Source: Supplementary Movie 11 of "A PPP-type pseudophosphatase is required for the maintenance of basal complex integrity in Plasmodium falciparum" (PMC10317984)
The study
The authors examine the basal complex, a contractile ring at the leading edge of each forming daughter cell (merozoite) when a malaria parasite divides by segmentation inside a red blood cell. They tag its proteins and image them in fixed and living parasites.

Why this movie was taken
It follows live a younger schizont, at about 40 h post-invasion when imaging starts, from a line with the fluorophores swapped relative to an earlier line, to check that findings do not depend on fluorophore choice. No knockdown is described. PfCINCH-mScarlet should be magenta and PfPPP8-mNeonGreen green; the supplied description calls both magenta, apparently an error. Both are basal complex proteins. Three panels, left to right: merge, magenta, green; in the last frame only the left panel shows an image. Each is a 3-dimensional rendering of confocal time-lapse stacks taken every 20 min. A clock and scale bar are printed but not legible here; total duration is uncertain.

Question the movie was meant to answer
How do the arrangement and brightness of each tagged protein behave over time in one schizont, and do the two behave alike?

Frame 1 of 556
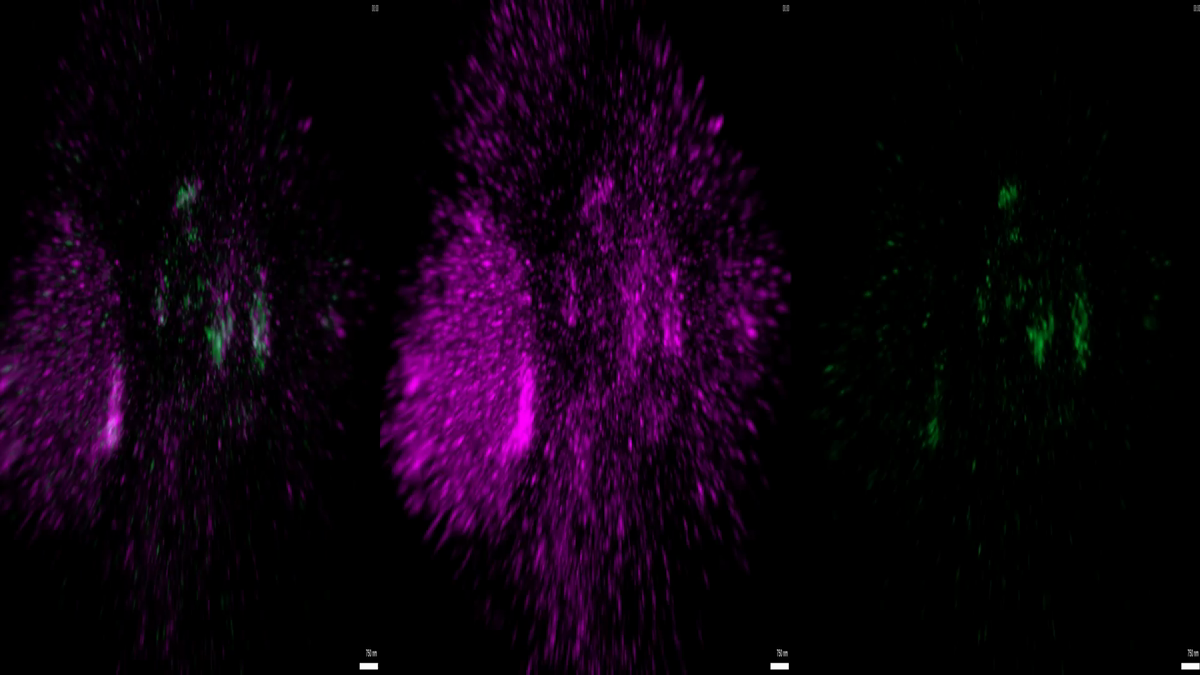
This Plasmodium falciparum schizont, inside a red blood cell, is a shared cytoplasm with many nuclei that will be divided into merozoites. In segmentation as known from other work, each daughter's inner membrane complex grows from its apical end, with a basal complex ring at the leading edge. The ring widens as it moves over the nucleus and organelles, then narrows at the basal end to help separate the daughter. PfCINCH and PfPPP8, a phosphatase-family protein, both belong to this ring; the movie asks whether they assemble, rearrange and change brightness together.

At about 40 h, both proteins already appear to be gathering at separate sites, probably the basal complexes of young daughters. PfPPP8 marks a handful of compact patches against a dark background, and PfCINCH is enriched, more faintly, at several of the same places. No open rings can be made out, which fits small, early rings, although blur and stretching in the rendering could hide them. The diffuse PfCINCH-channel speckle and the broad haze to one side have little PfPPP8 counterpart; they may be unassembled protein, autofluorescence or noise. The intense streak bordering that haze carries some PfPPP8, so it could include real basal complex. Relative protein amounts cannot be judged across the two channels.

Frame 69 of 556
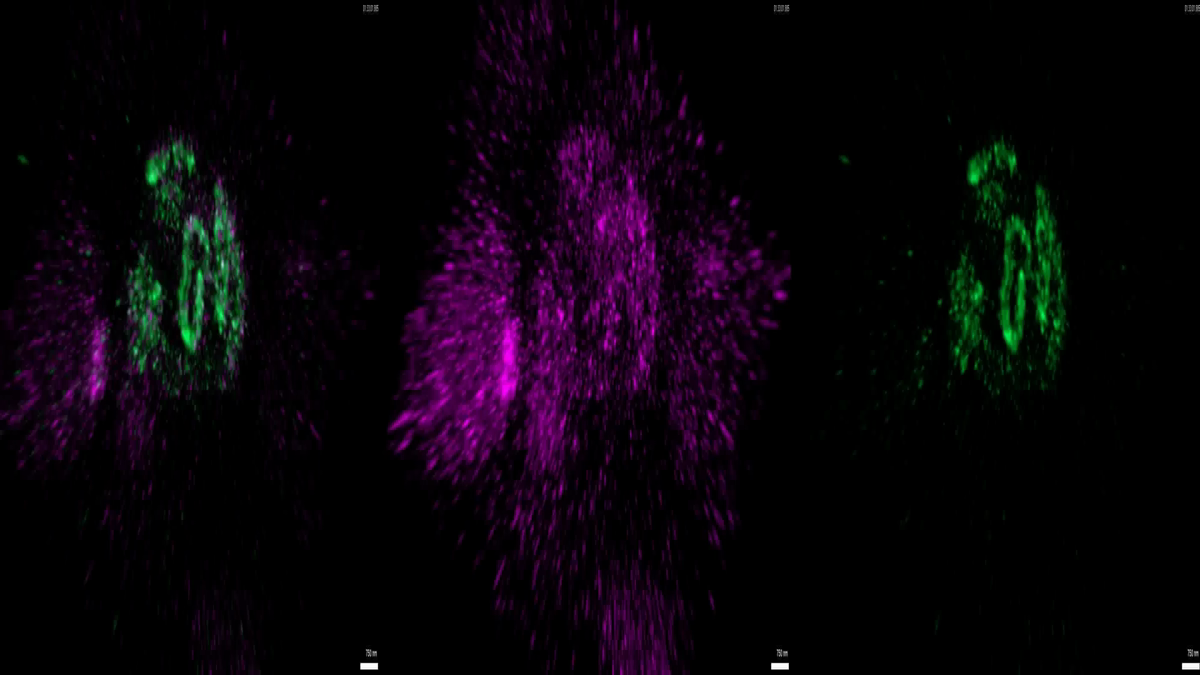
The basal complexes are opening into rings and widening while PfPPP8 accumulates on them. The compact PfPPP8 patches first gained dark centres; one became a clear loop about 1.2 µm across, then lengthened into an oval close to 2 µm long, which now has two lobes, as if two loops shared one outline. This supports the earlier reading of young daughters. The image is squeezed sideways about threefold, so the loops are much rounder than they look. Total PfPPP8 signal more than doubles over these five time points (1 h 33 min on the movie's clock) while the loops enlarge, so a fixed pool is probably not just being spread thinner; new protein is likely being recruited. The viewpoint turns twice on the way, which alters how open some loops look, but the loops persist through the stretch between turns when the view is nearly still.

PfCINCH remains weakly enriched around the same structures, but its rings are too noisy to resolve, so matching expansion cannot be confirmed. The neighbouring haze dims, perhaps from bleaching. Its intense streak now has little PfPPP8, making basal complex there less likely and autofluorescence, perhaps from haemozoin, more plausible.

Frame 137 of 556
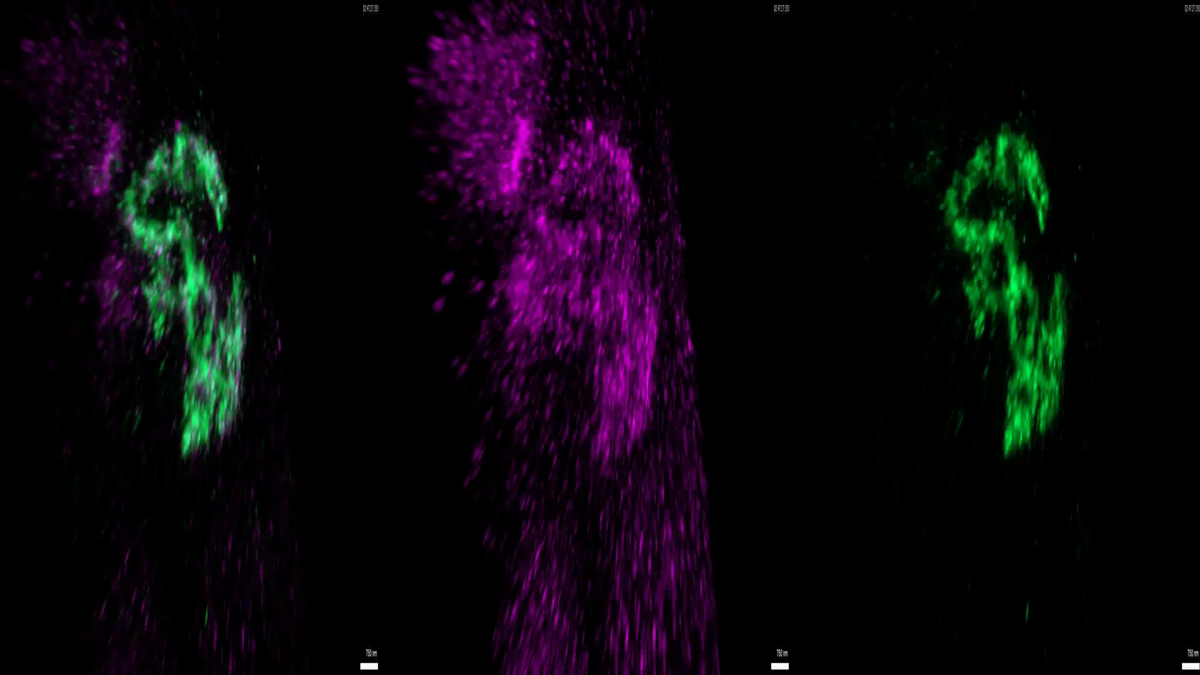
The basal complexes appear to be doubling. In one step, at 1 h 51 min, the two-lobed PfPPP8 oval gives way to two loops side by side, and one time point later to two closed rings in contact, each about 0.75 µm across; a neighbouring group also becomes a chain with separate dark centres. The view hardly moves at the first step, so this is a real change rather than a change of angle, although the pair lies across the old oval's axis, so the schizont could have turned to expose a different pair. Doubling fits the last nuclear divisions: in fixed parasites, dividing nuclei carry paired rings, probably made when one ring breaks and reseals as two (PMC10727503), and doublets mark schizonts younger than about 44 h (PMC11175456).

PfPPP8 keeps brightening, and over the later time points its rings extend into a broad, incomplete arch at one end of the schizont and a crowded, mesh-like group at the other. The view is turning by then and neighbouring rings overlap, so widening of single rings cannot be judged and no contraction can be claimed.

PfCINCH traces the same arch and crowded band, including much of the arch's dark centre, so the two proteins share the larger structures. Its rings remain too noisy to compare timing or amount. The intense streak still carries little PfPPP8, which again argues against basal complex there.

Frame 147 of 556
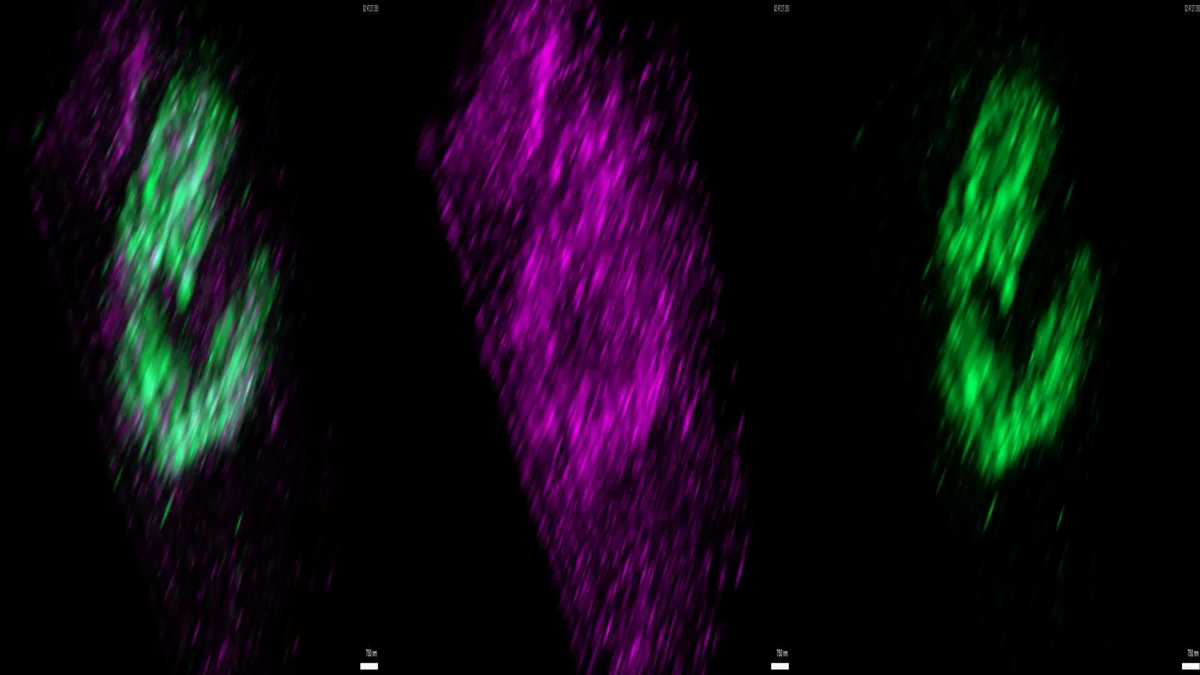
The basal complexes probably did not change here: the same assembly is being seen from another angle. The arch and the crowded band move smoothly into two broader masses, the lower one V-shaped, while the background speckle tilts and stretches with them and a straight volume edge appears. That fits rotation of the rendering within one time point, rather than ring growth or contraction. The arch's dark centre fills in because rings seen obliquely overlap and are smeared by axial blur.

The second viewpoint does show that PfCINCH and PfPPP8 still coincide in both masses, so their overlap is less likely to be chance alignment of structures at different depths. This supports the two proteins sharing basal complexes, though PfCINCH is too noisy to compare individual rings.

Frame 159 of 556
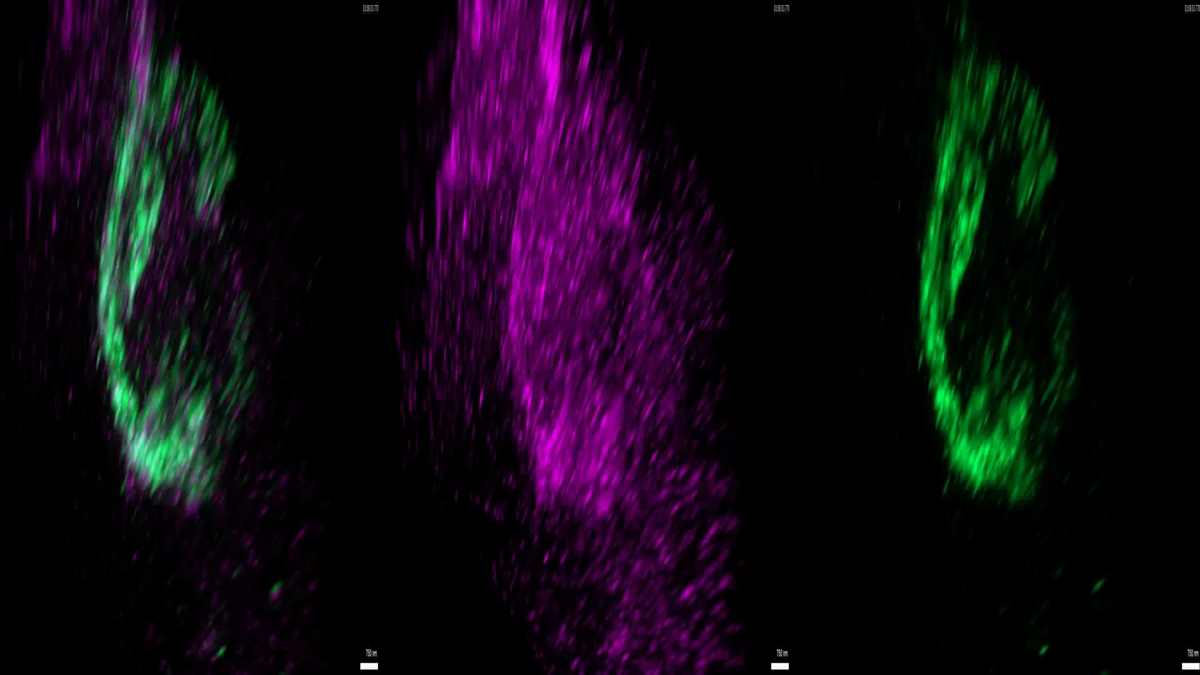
The basal complexes still look like a connected group, now spread around a PfPPP8-poor interior, which fits many daughters forming around the edge of a shared cytoplasm. PfPPP8 first rearranges abruptly, as the upper mass and the V close into one outline; this could be a new time point or the schizont shifting. The outline then opens smoothly into a long, thin limb, a dense lower cluster and a faint far side. Background speckle and the volume edges move with it, so this later part is mostly rotation. The thinning and fading therefore probably reflect less overlap between rings in this view, and possibly clipping, rather than PfPPP8 loss or ring contraction.

PfCINCH still accompanies PfPPP8 along the limb and in the lower cluster, strengthening the case for shared basal complexes. On the faint side PfCINCH cannot be told from noise, so separate behaviour is not shown. The intense PfCINCH-channel streak now meets the limb's upper end, but this may be only alignment in depth.

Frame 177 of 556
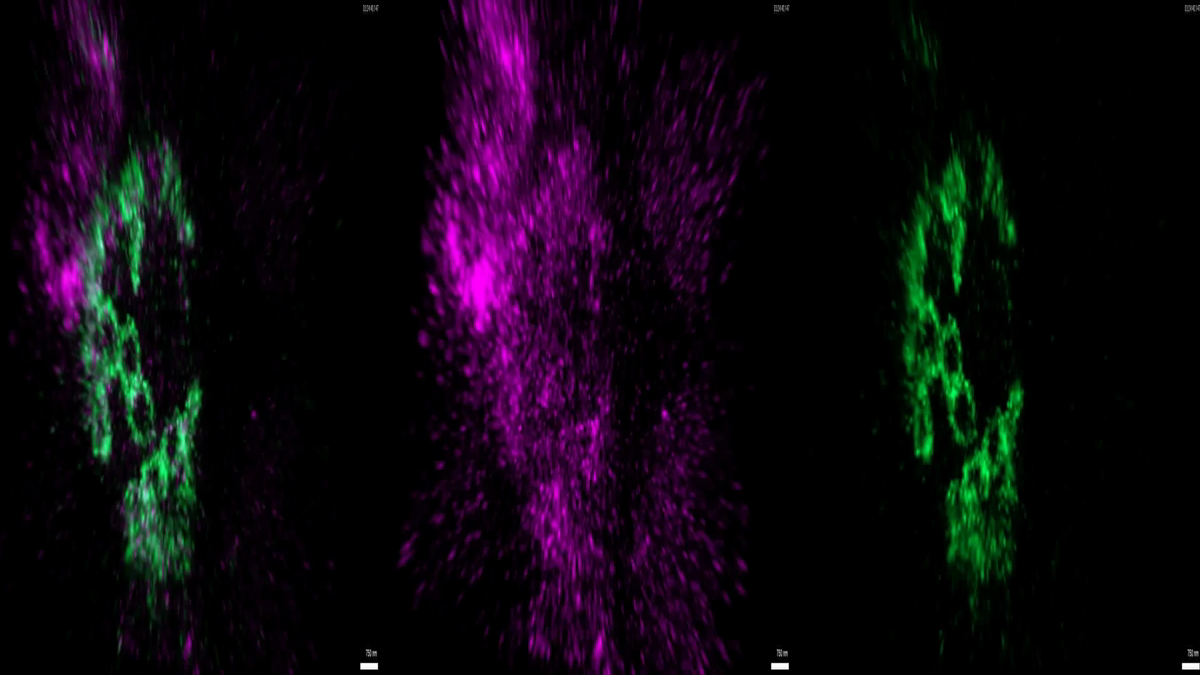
Each daughter appears to be carrying its own basal complex ring. The continuous PfPPP8 limb resolves, as the view turns, into a chain of small closed loops with dark centres, lying side by side with little space between them; the clearest are about 0.8 to 0.9 µm across. This fits neighbouring merozoites forming around a shared cytoplasm, with rings open and not yet constricted. The continuous bands and broad arch seen from other angles are therefore probably rows of overlapping rings.

After a near-still stretch, the upper group draws into a rounder arch and the lower cluster into a slanted row of loops in one jump, probably a new time point. The loops persist across it without a clear change in PfPPP8 brightness, so neither contraction nor loss is evident.

In the same jump, an intense PfCINCH-channel patch appears beside the ring group. It has almost no PfPPP8, so it is more likely autofluorescent material or a neighbouring object than PfCINCH leaving the rings. PfCINCH still overlaps the lower cluster, but its individual rings stay unresolved.

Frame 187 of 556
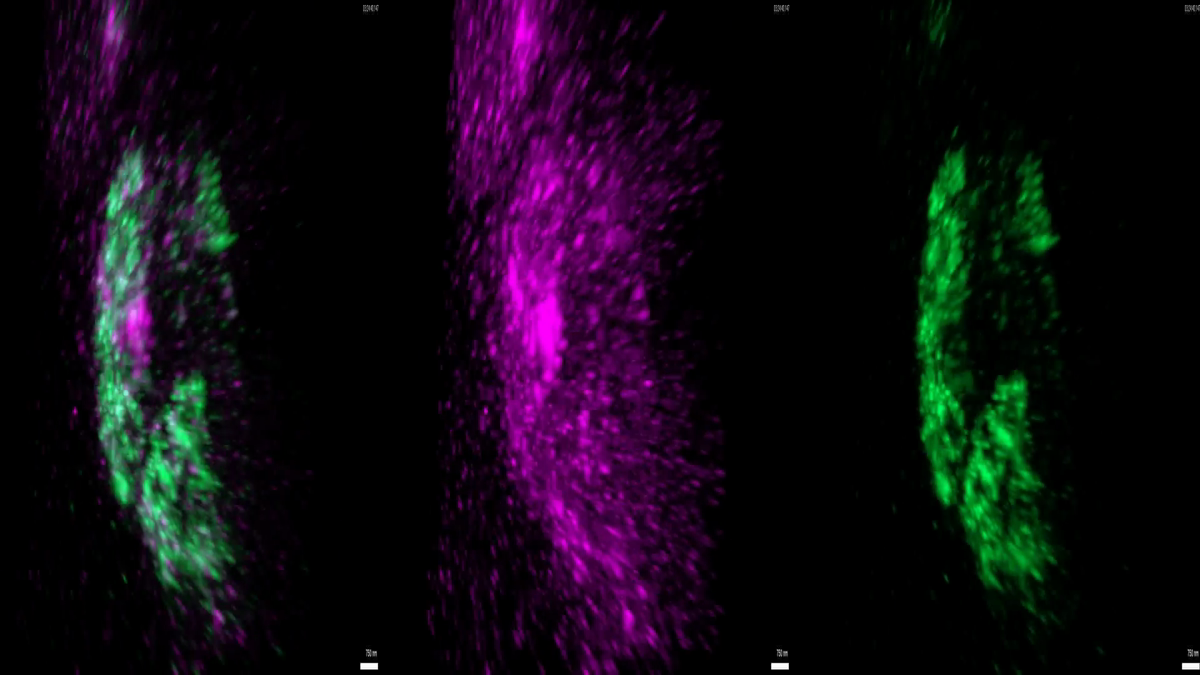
The basal complexes probably did not change here; the same rings are being seen from a new angle. They hold almost still at first, then the PfPPP8 loops close smoothly into solid bands while the background speckle swings with them. That fits tilted rings overlapping and smearing along the optical axis, so their lost dark centres are not evidence of contraction. PfPPP8 stays about as bright, and the PfPPP8-poor interior persists, as expected if daughters still surround a shared cytoplasm.

The turn helps place the intense PfCINCH-channel patch. It slides from outside the rings, across the limb, to the edge of the dark interior without PfPPP8 following it, so it lies at a different depth and its brief overlap with the limb was alignment. Haemozoin in an off-centre food vacuole or a neighbouring object could explain it; PfCINCH outside the rings is not excluded. Fainter PfCINCH still accompanies PfPPP8 in the limb and lower cluster, supporting shared basal complexes.

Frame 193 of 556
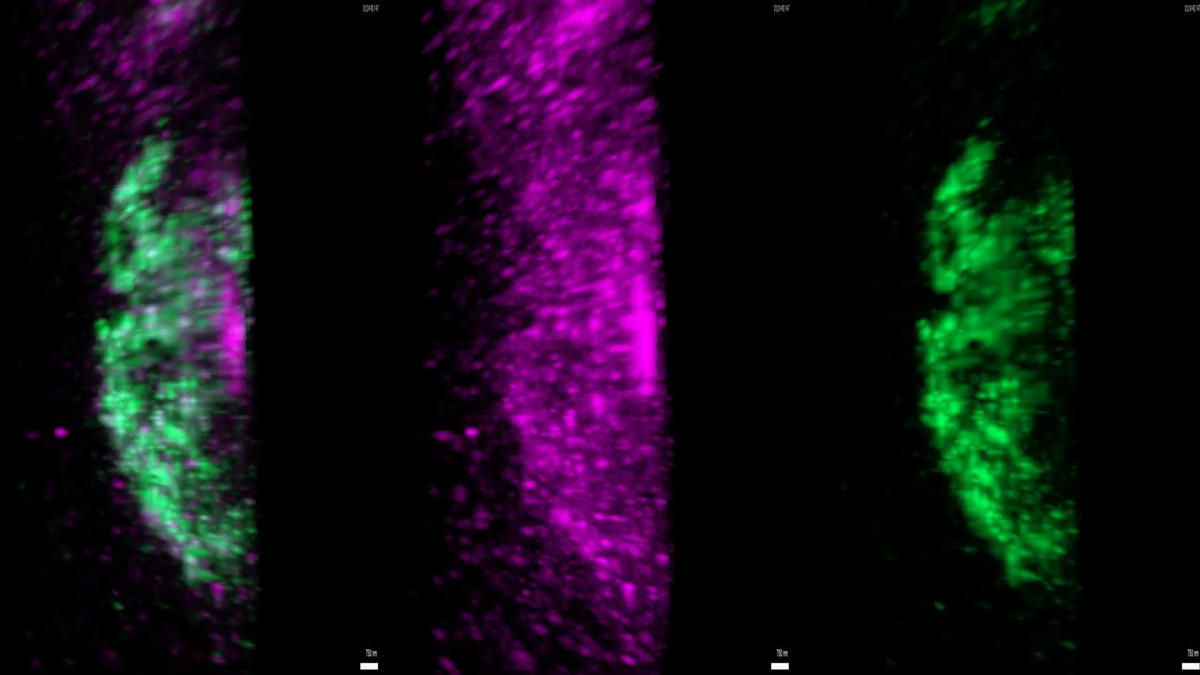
The basal complexes probably did not change in this interval. The movement is smooth, and the background speckle swings with the rings, so this is the same assembly seen more nearly side-on. The PfPPP8-poor interior fills gradually as near rings pass across it, with no sign that protein moved inward. The filled outline is therefore not evidence of contraction, and the layout still fits daughters arranged as a curved shell around a shared cytoplasm.

This angle also shows that PfPPP8 and the PfCINCH background both stop at one straight edge. That is probably the limit of the imaged stack, so some rings may lie beyond it, and faint or missing PfPPP8 there should not be read as loss.

The intense PfCINCH-channel patch moves to that same edge without matching PfPPP8, which supports its being at a different depth from most rings. Haemozoin or material at the stack boundary both remain possible. Fainter PfCINCH still overlaps PfPPP8 in the shell, but its rings stay unresolved.

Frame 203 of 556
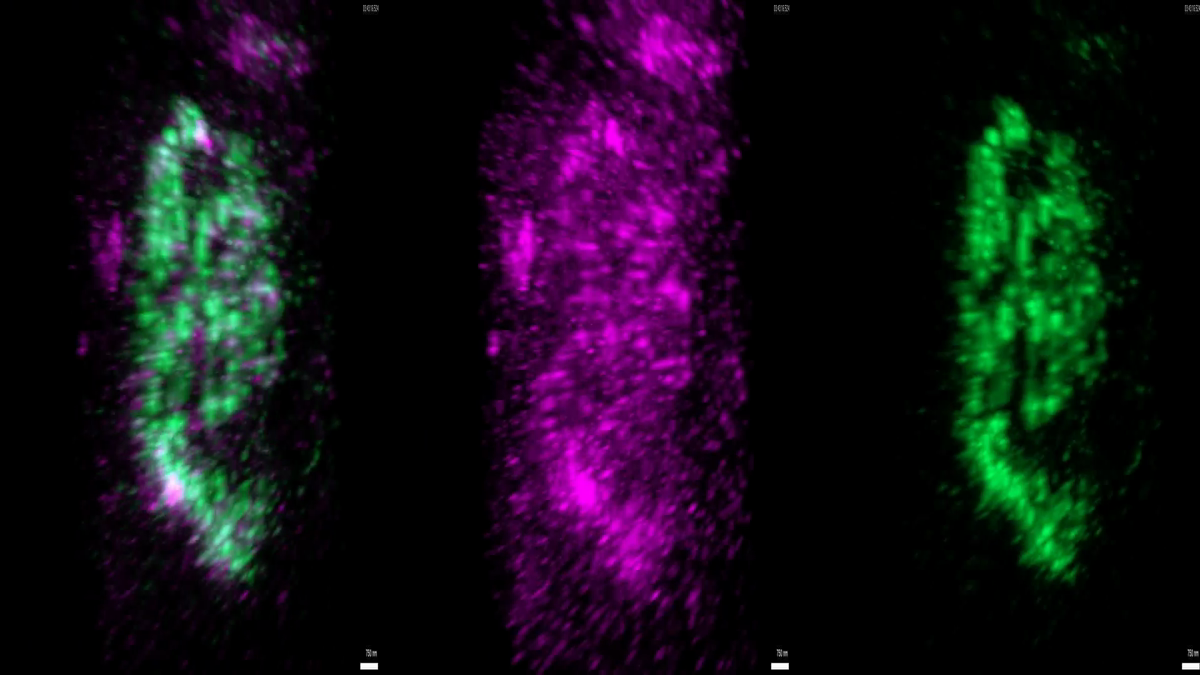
The basal complexes rearrange as a group in one abrupt step, probably a new 20-min time point, and then the same assembly is viewed from a changing angle. In that step the gap in the PfPPP8 shell closes, and the shell no longer ends at a straight cut. The schizont shifting within the imaged stack would explain this as well as ring movement would. As the view turns, the filled outline reopens into close-set narrow loops and parallel strips with dark slits, beside a denser lower limb. PfPPP8 therefore still appears to mark many open rings around a shared cytoplasm, with no clear loss or contraction.

PfCINCH still overlaps PfPPP8 in the lower limb, but two compact PfCINCH-channel spots also appear in the jump. The lower one slides across the limb during rotation, so its overlap may be only alignment. An elongated patch similarly emerges outside the shell with almost no PfPPP8, making haemozoin or neighbouring material more likely than basal complex.

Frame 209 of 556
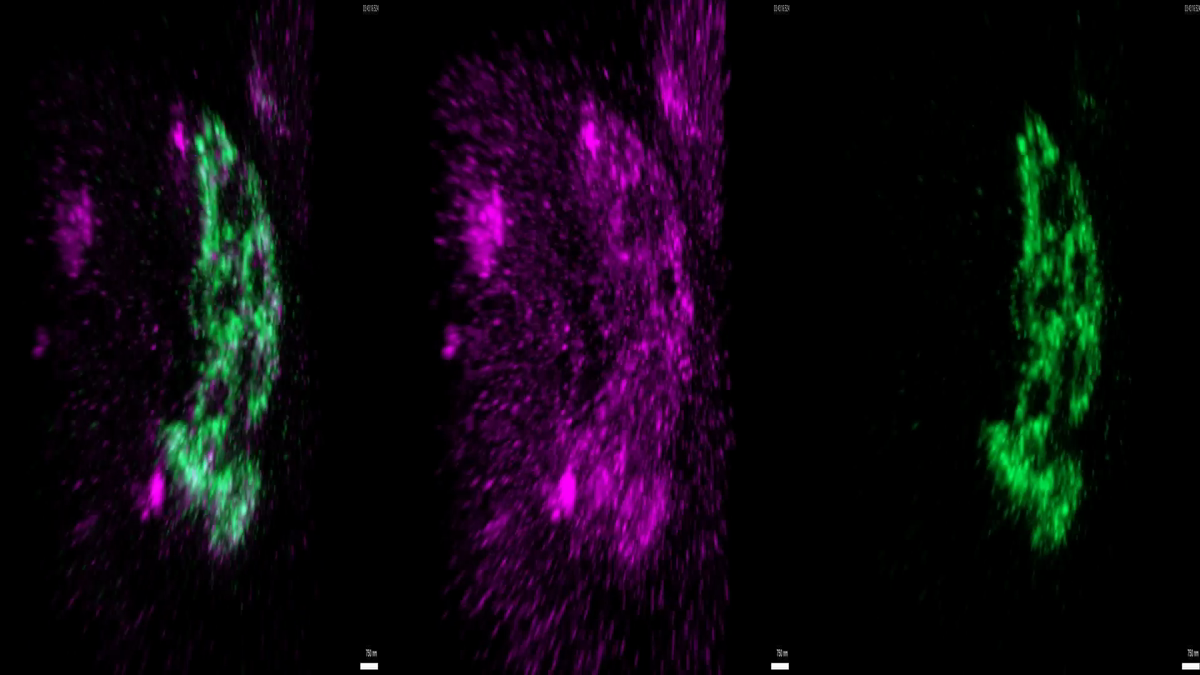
The basal complexes probably did not change here; a smooth turn within one time point shows the same rings from another side. The crowded PfPPP8 mass resolves into a narrow, curved network of loops with dark centres, so many rings still look open, with no sign of contraction. The narrowing is the changing view, and the apparent dimming is probably less overlap between rings.

This angle corrects my picture of a shell enclosing the cytoplasm: the detected rings form a curved layer on one side, with almost no PfPPP8 opposite although PfCINCH-channel speckle shows that region was imaged. Signal lost with depth could still hide rings there.

PfCINCH follows this layer faintly, and a small gap in it lies near the centre of one PfPPP8 loop, a hint of shared ring shape. The two compact PfCINCH-channel spots slide clear of PfPPP8, so their overlap was alignment. With the distant elongated patch, they are more likely autofluorescence, perhaps haemozoin, than ring protein.

